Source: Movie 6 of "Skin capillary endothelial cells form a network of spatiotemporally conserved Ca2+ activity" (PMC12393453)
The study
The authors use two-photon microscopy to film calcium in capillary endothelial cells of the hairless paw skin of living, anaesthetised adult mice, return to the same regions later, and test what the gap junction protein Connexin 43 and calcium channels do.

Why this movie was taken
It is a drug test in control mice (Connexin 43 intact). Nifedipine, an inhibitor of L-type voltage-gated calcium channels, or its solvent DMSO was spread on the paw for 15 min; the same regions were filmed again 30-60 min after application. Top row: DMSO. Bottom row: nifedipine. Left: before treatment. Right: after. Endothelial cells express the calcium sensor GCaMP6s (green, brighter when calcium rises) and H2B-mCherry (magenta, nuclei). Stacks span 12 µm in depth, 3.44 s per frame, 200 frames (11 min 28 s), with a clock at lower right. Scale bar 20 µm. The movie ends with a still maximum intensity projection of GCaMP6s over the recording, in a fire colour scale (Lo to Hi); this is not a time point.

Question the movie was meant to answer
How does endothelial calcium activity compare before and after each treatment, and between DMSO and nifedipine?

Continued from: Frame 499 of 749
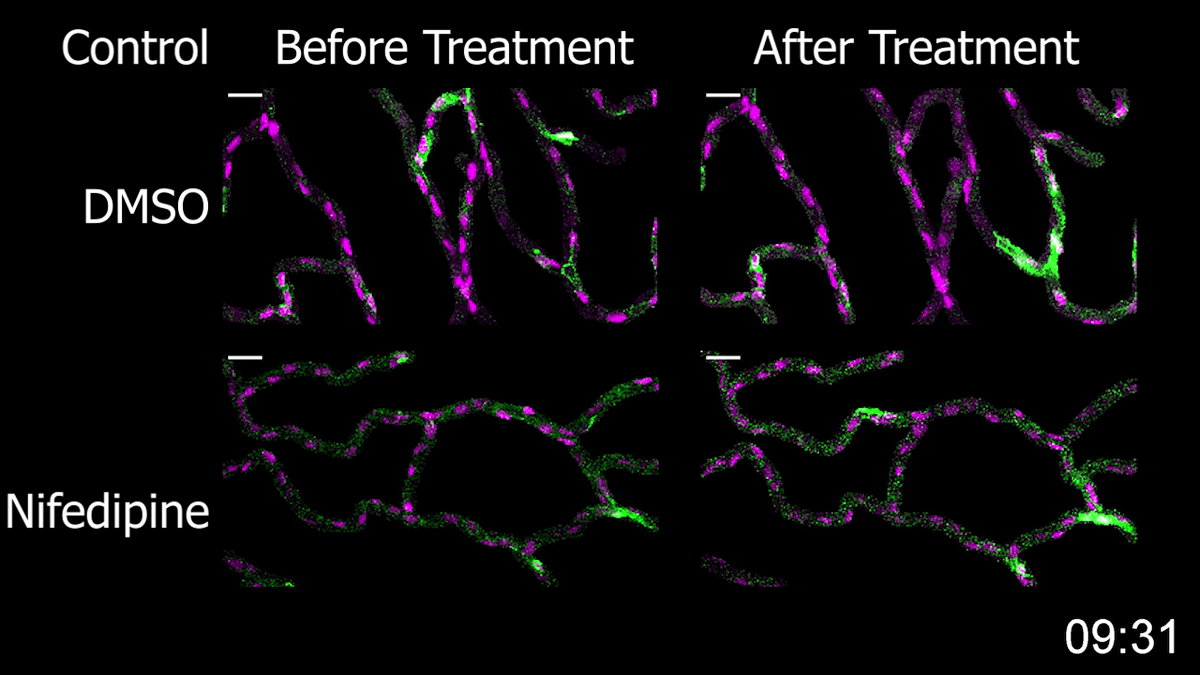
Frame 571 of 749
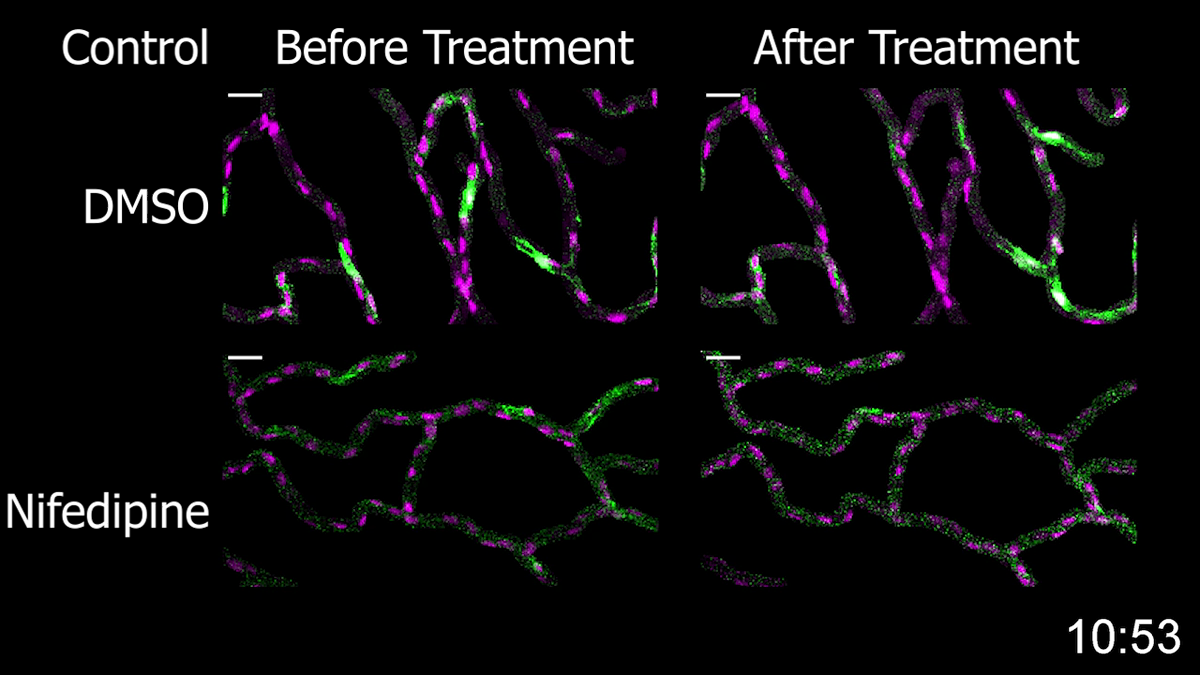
Endothelial cells are combining very long events with fresh firing elsewhere. After DMSO, the limb cell holds high calcium from 9:31 through 10:39 and is only dimming at 10:53, while the segment above the junction has faded by 9:58. The cell below the junction stays low beside this plateau, then is high through its nuclear region at 10:53. A lit neighbour therefore does not reliably trigger the next cell; weak coupling, refractory stores or independent firing could explain the delay. Before DMSO, the matching limb cell is quiet until 10:39 and high by 10:53, together with a cell inside the loop and one at the left junction, with no active chain between them.

After nifedipine, the right-hand junction drops sharply by 9:44, but the cell at the upper-segment bend refires and activity extends around the bend at 10:12. The connecting capillary's lower half lights at 10:12-10:19 and its middle at 10:22; the lower half is up again at 10:26 and the middle at 10:39. This alternation has no single direction, unlike the middle-to-lower-end order around 4:21, so two cells firing in turn explain it at least as well as relay. The network is nearly quiet at 10:53, but earlier lulls recovered, so this is not evidence of block.

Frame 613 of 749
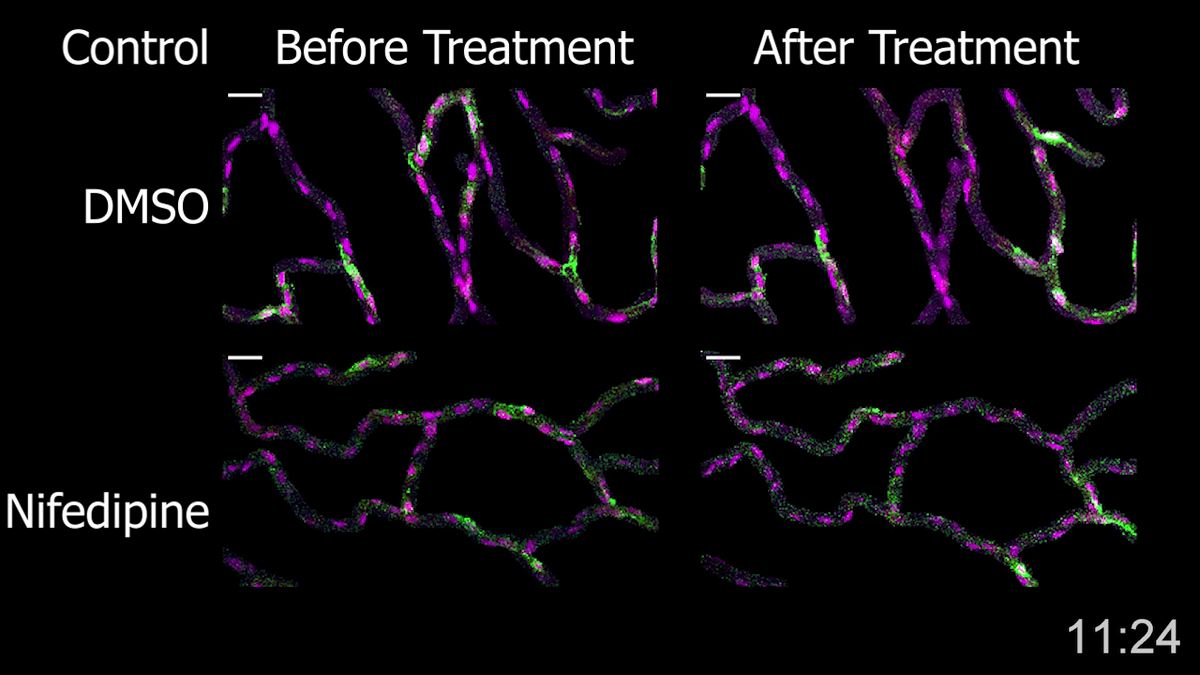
Endothelial cells are still passing activity around and refiring as the recording ends. In the nifedipine region before treatment, the upper-right branch is active at 10:53 and quiet by 11:00, when a cell on the arch peaks and the limb toward the right-hand junction lights; activity reaches past that junction by 11:07 and has largely subsided by 11:17. The step from limb to junction fits local relay. The upper-right branch is less clearly its source, because the stretch between it and the lit part of the limb stays low while the arch fires at the same time, so a shared stimulus such as flow or separate firing remains possible.

Before DMSO, the limb cell's plateau collapses between 11:07 and 11:17 as the junction cells rise, a handover at a site that has previously fired jointly. After DMSO, the cells below the junction decline, the side-branch cell stays high, and the left junction becomes active.

After nifedipine, the lull ends: the right-hand junction fires by 11:17, and the lower branch is high by 11:24. Activity thus recovers without washout, so this region shows no obvious block, if the drug reached it; a modest reduction would need quantification. Faint tints at the end come from blending into the projection, not new calcium events.

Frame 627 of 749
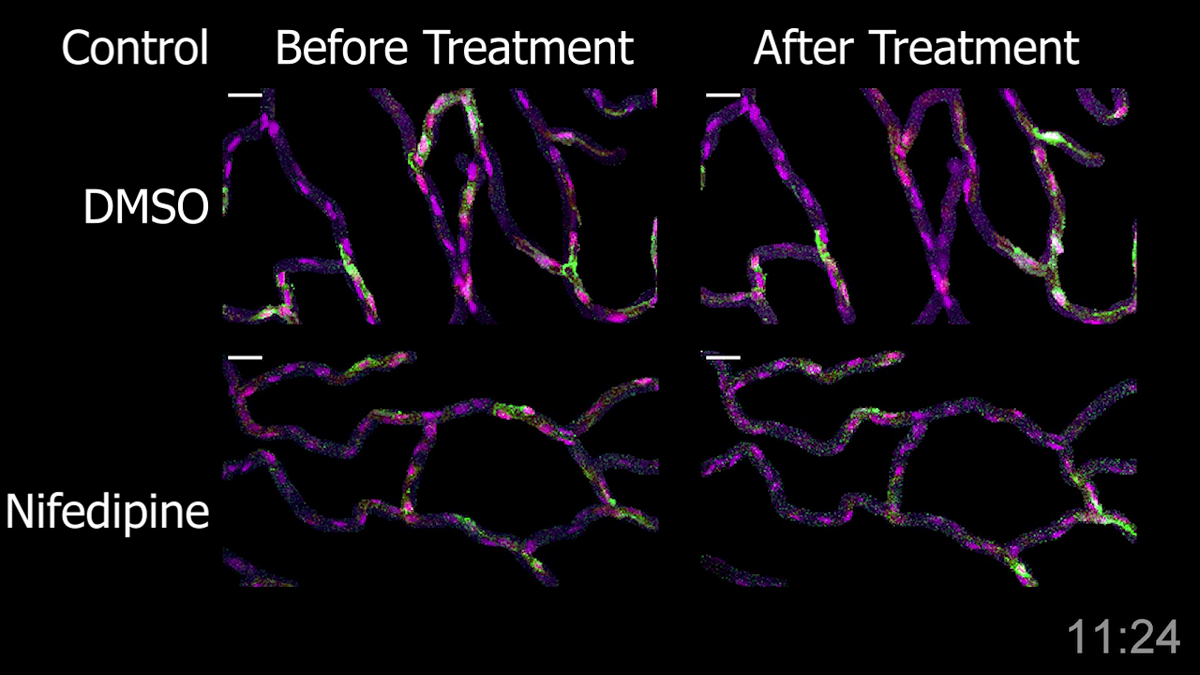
The endothelial cells do nothing new that can be read here: the clock holds at 11:24, and the apparent brightening is the last time point dissolving into the GCaMP6s projection. No calcium rise, relay or recovery should be inferred from it.

What emerges is a memory of peak calcium in each cell over the whole recording. After DMSO, cells at the loop's left shoulder and down its right limb gain signal although they are quiet at the final time point, in keeping with their earlier firing. The side-branch cell and right-hand junction were already high. In the nifedipine region, tints likewise appear along segments that are now resting, before and after treatment. A maximum keeps only each site's highest value, so a cell that fired once can look like one that fired repeatedly or held a plateau. It therefore cannot exclude an effect of L-type block on event frequency or duration.

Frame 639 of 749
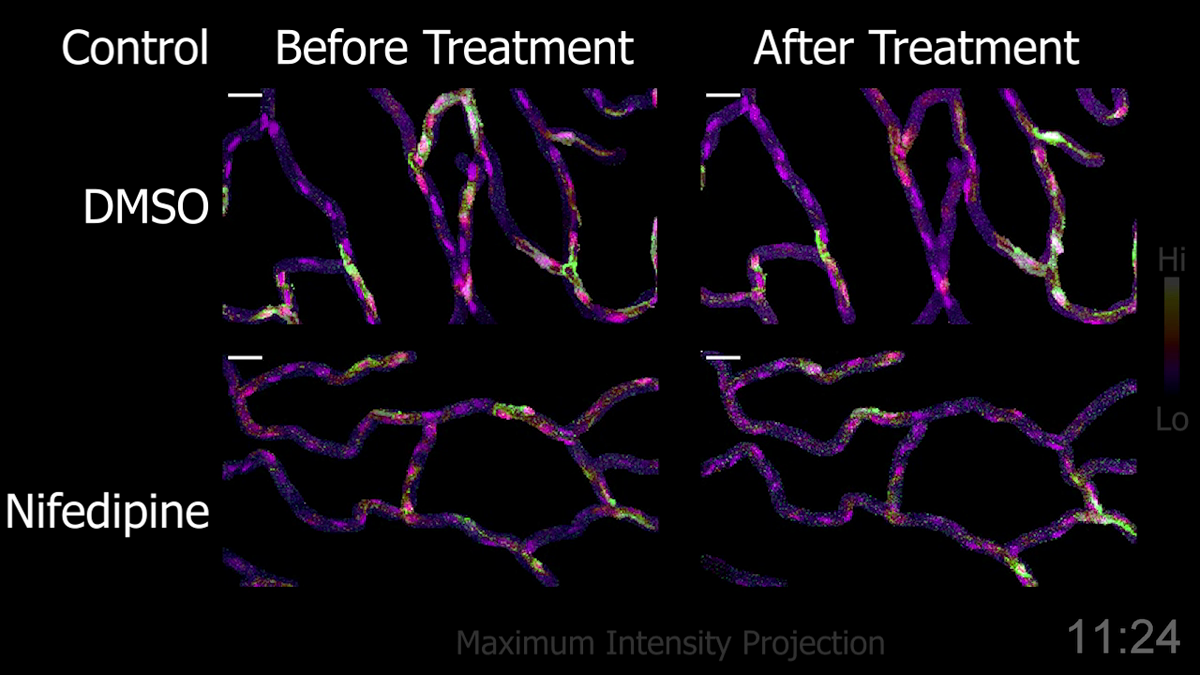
The endothelial cells show no new calcium activity here: the clock stays at 11:24 while the last time point keeps dissolving into the maximum projection, now labelled as such. H2B-mCherry is still mixed in, so peak calcium cannot yet be read cleanly from the scale.

The emerging record does suggest that activity is uneven among cells. In the DMSO region, the long capillary on the far left stays mostly low in both sessions, apart from its lower end, whereas the side branch and right-hand junction carry strong signal in both. Cells may differ in receptors, stores, coupling or local flow, which could make some sites more prone to firing, although sensor expression could differ too.

In the nifedipine region, the upper-segment bend, right-hand junction and lower branch retain high signal after treatment, consistent with the strong events seen there earlier. Whether peaks elsewhere are lower needs the finished projection.

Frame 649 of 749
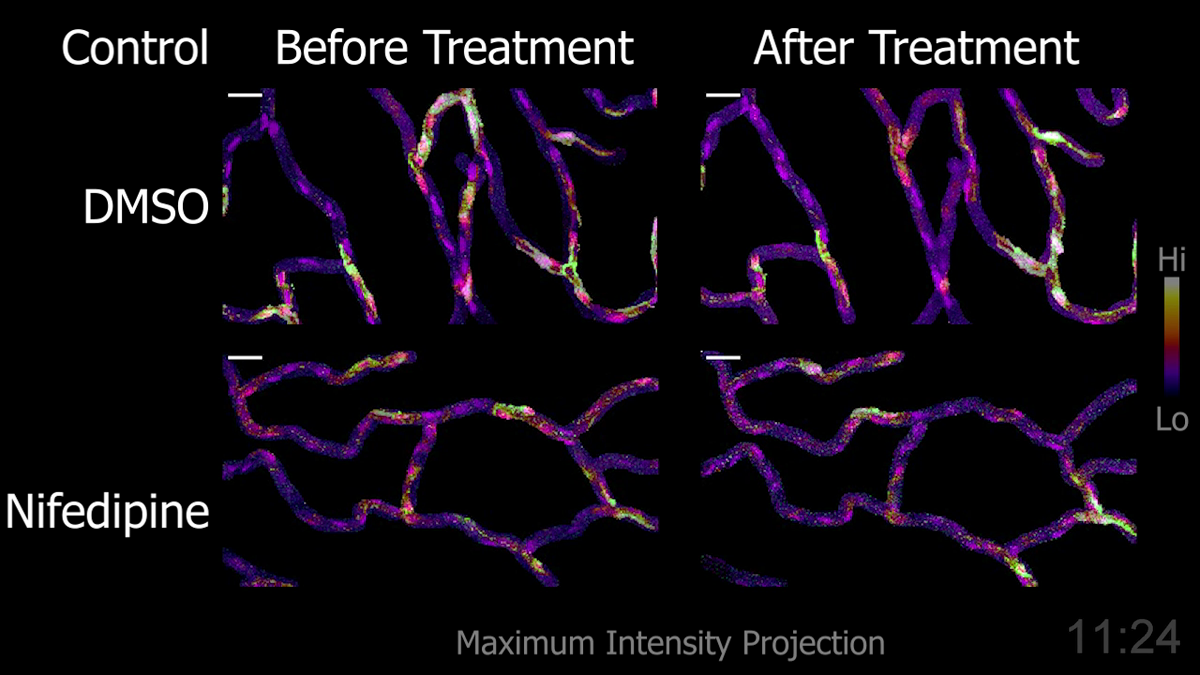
The endothelial cells add no new calcium event here: the clock remains at 11:24, and the change is still the last time point giving way to the peak-calcium projection, now about half mixed in.

The record suggests that largely the same sites peak high in both sessions, with or without drug, with local changes on top. The right-hand junction is strong before and after in both networks, as are the upper-segment bend and lower branch in the nifedipine region, and many resting stretches stay low both times. Against this, after DMSO the loop's apex and the limb inside it carry much less peak signal than before; after nifedipine the upper-right branch and the segment leading to it are lower. Because solvent alone is accompanied by such local losses, those in the nifedipine region cannot be assigned to L-type block. A minority of cells probably drift in and out of active states as stores, receptor stimulation or flow vary. Residual nuclear marker still prevents a clean reading of weaker peaks.

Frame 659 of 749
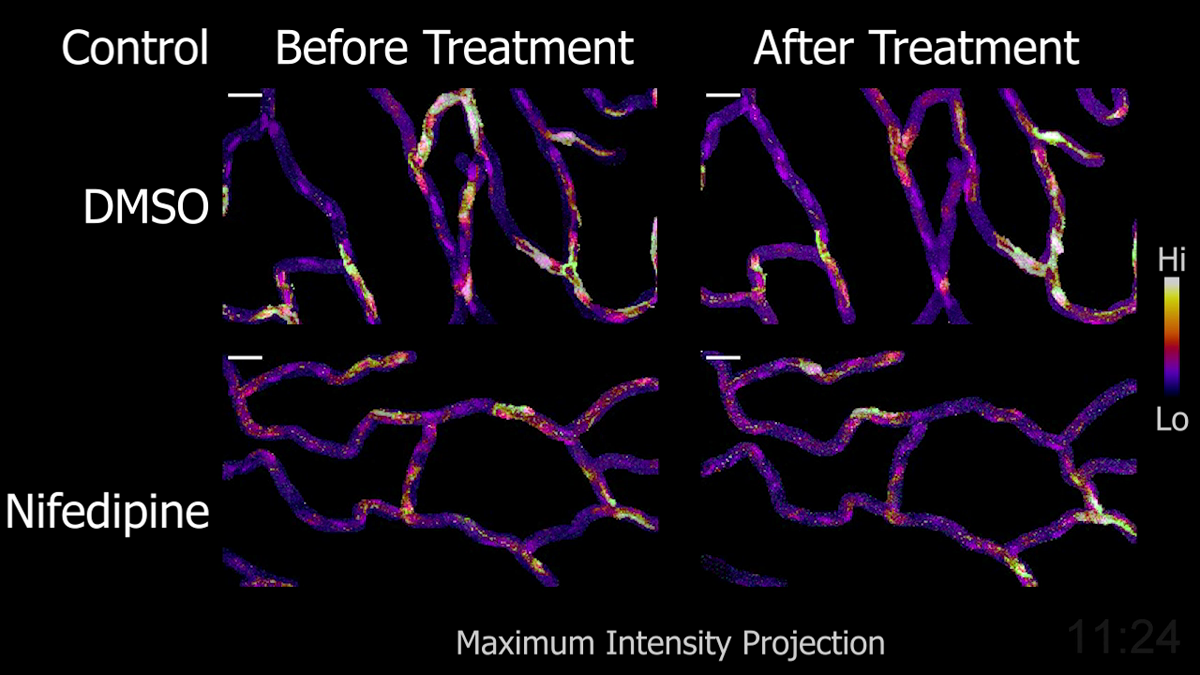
The endothelial cells add no new activity: the clock, now almost faded out, still reads 11:24, and the peak-calcium projection is simply replacing the last time point.

The clearing record does show how sharply peak calcium can stop within a vessel. After nifedipine, the high signal on the upper segment near the bend runs as a narrow strip along one side of the capillary, with much lower signal beside and beyond it. In the DMSO region, strong signal at the right-hand junction likewise gives way abruptly to a low stretch up the adjoining limb. These edges probably follow single cell borders. Even with Connexin 43 intact, then, some neighbours never reached a comparable peak in over 11 min, so any coupling does not equalise calcium between cells. It may pass a messenger that only some cells are ready to answer, although uneven sensor expression could sharpen the contrast. This adds nothing against nifedipine-treated cells retaining strong peaks.

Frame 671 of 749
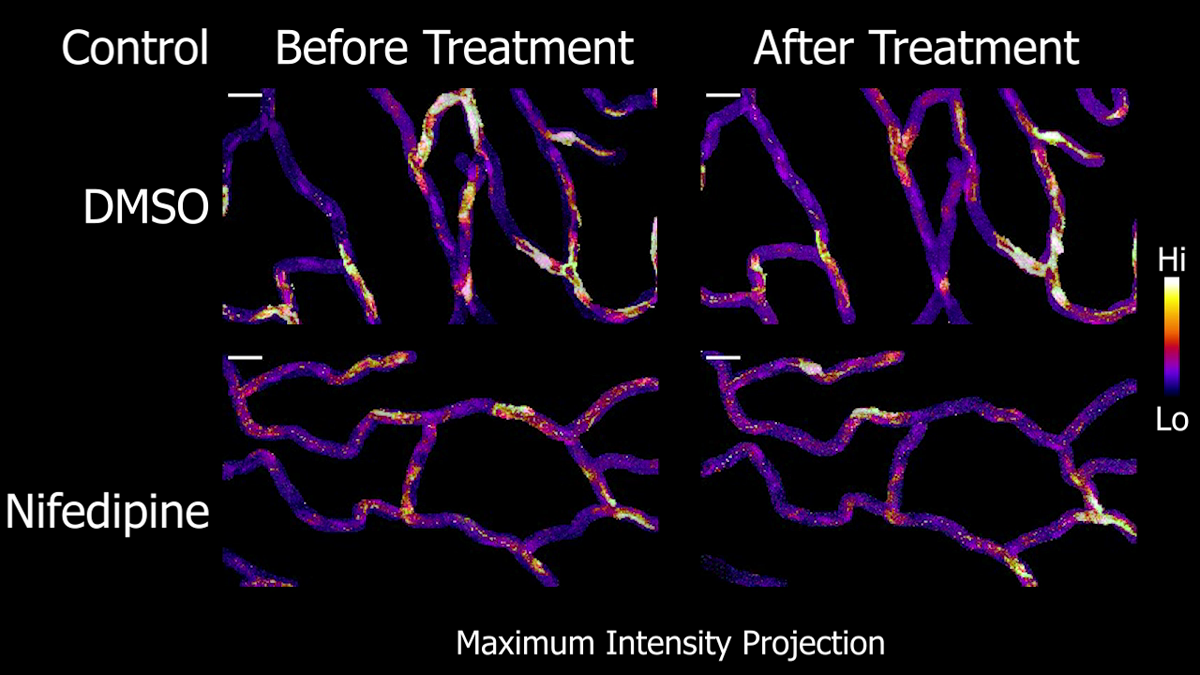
The endothelial cells add no new event. The clock has gone, and the peak-calcium record dominates, though the last time point still makes up about 30% of the picture and tints cells that were active at the end.

The two sessions read as one conserved pattern with local gains and losses. After nifedipine, cells on the upper arch and upper-right branch peak lower than before, but one on the uppermost capillary, the upper-segment bend, the right-hand junction and the lower branch peak as high or higher. DMSO shows the same mix: the loop's apex and inner limb lose signal, the limb above the right-hand junction gains, and the side branch stays at the top of the scale. If nifedipine reached these cells, L-type channels are not needed for strong peaks while Connexin 43 is intact; store release and non-L-type entry probably suffice. Because a maximum ignores how often and how long cells fired, it leaves open an effect on frequency or duration.

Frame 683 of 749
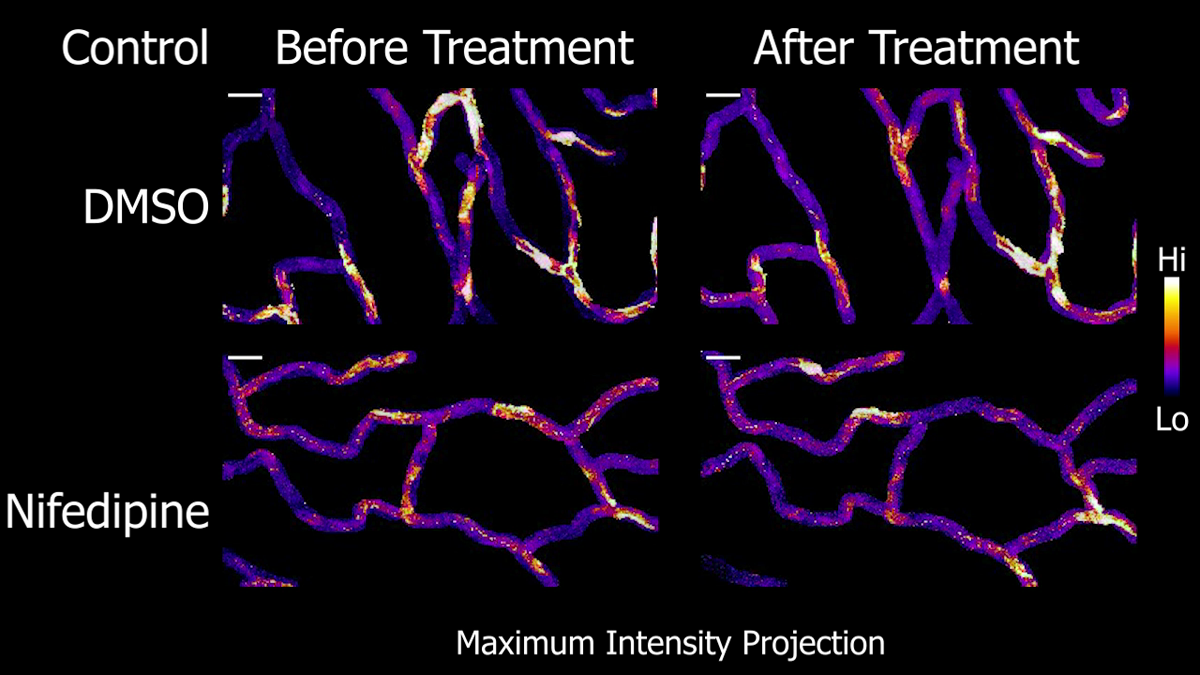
The endothelial cells do nothing new here: the peak-calcium projection has nearly replaced the final time point, which still contributes about a fifth of the picture. The earlier reading is unchanged. Strong peaks survive nifedipine at the right-hand junction, the lower branch and the upper-segment bend, while the upper arch and upper-right branch peak lower, and DMSO is accompanied by a similar mix of local gains and losses.

Most sites keep their rank between sessions: cells such as those at the right-hand junctions of both networks peak high in both, and only some change state. Lasting differences in receptors, stores or local flow could keep certain cells excitable, though stable differences in sensor expression would look similar. The highest cells sit at the top of the scale, so a modest drug effect on their amplitude could be hidden. Isolated bright specks along resting segments are probably noise kept by the maximum, not small calcium events.

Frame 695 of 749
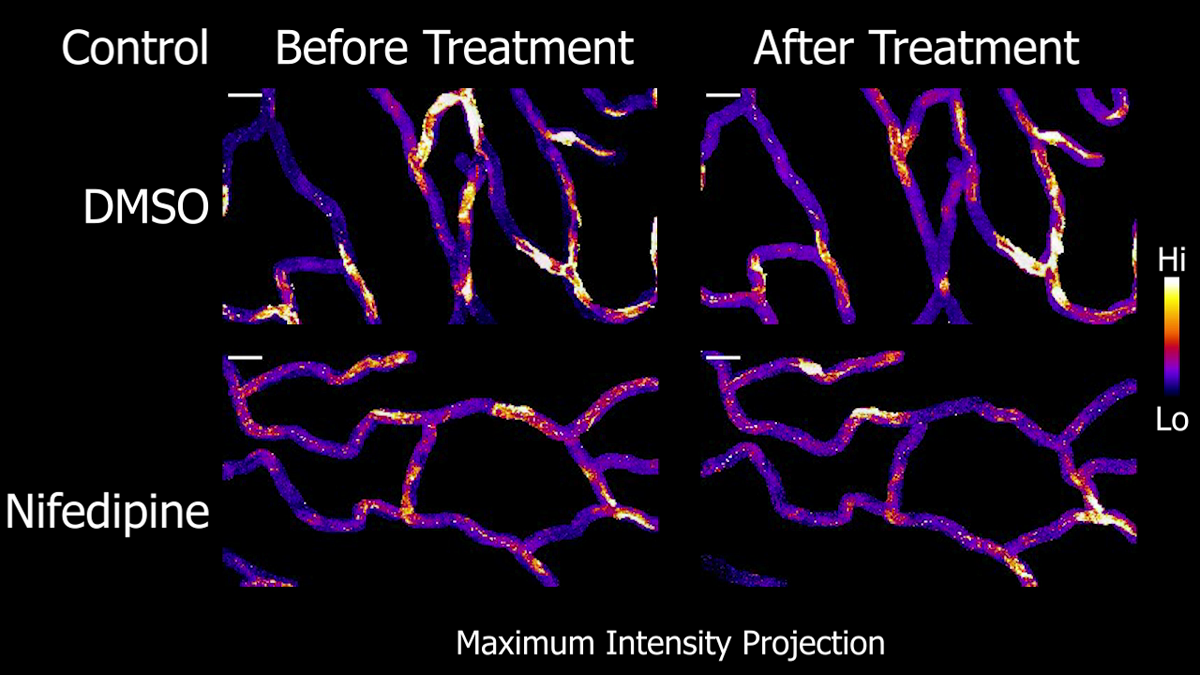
The endothelial cells do nothing new here: the peak-calcium projection is in the last part of its fade-in, about nine-tenths complete, so the gain in contrast says nothing about timing, relay or recovery. The conclusion stands that strong peaks persist after nifedipine, and that DMSO is accompanied by comparable local changes in which cells peak high.

One local loss deserves caution. The capillary fragment at the lower-left edge of the nifedipine region is dim along its whole visible length after treatment, whereas before it held some high signal. Its resting GCaMP6s signal is about a third lower as well, while H2B-mCherry there is about as strong as before, so a simple loss of focus is not well supported. Because the fragment lies at the edge and a slightly different part may be in view, its dimness is weak evidence for calcium suppression. Elsewhere, resting segments remain readable beside cells with high peaks, so sensor signal was not lost generally. A small drug effect would need event counts and durations from many regions and mice.

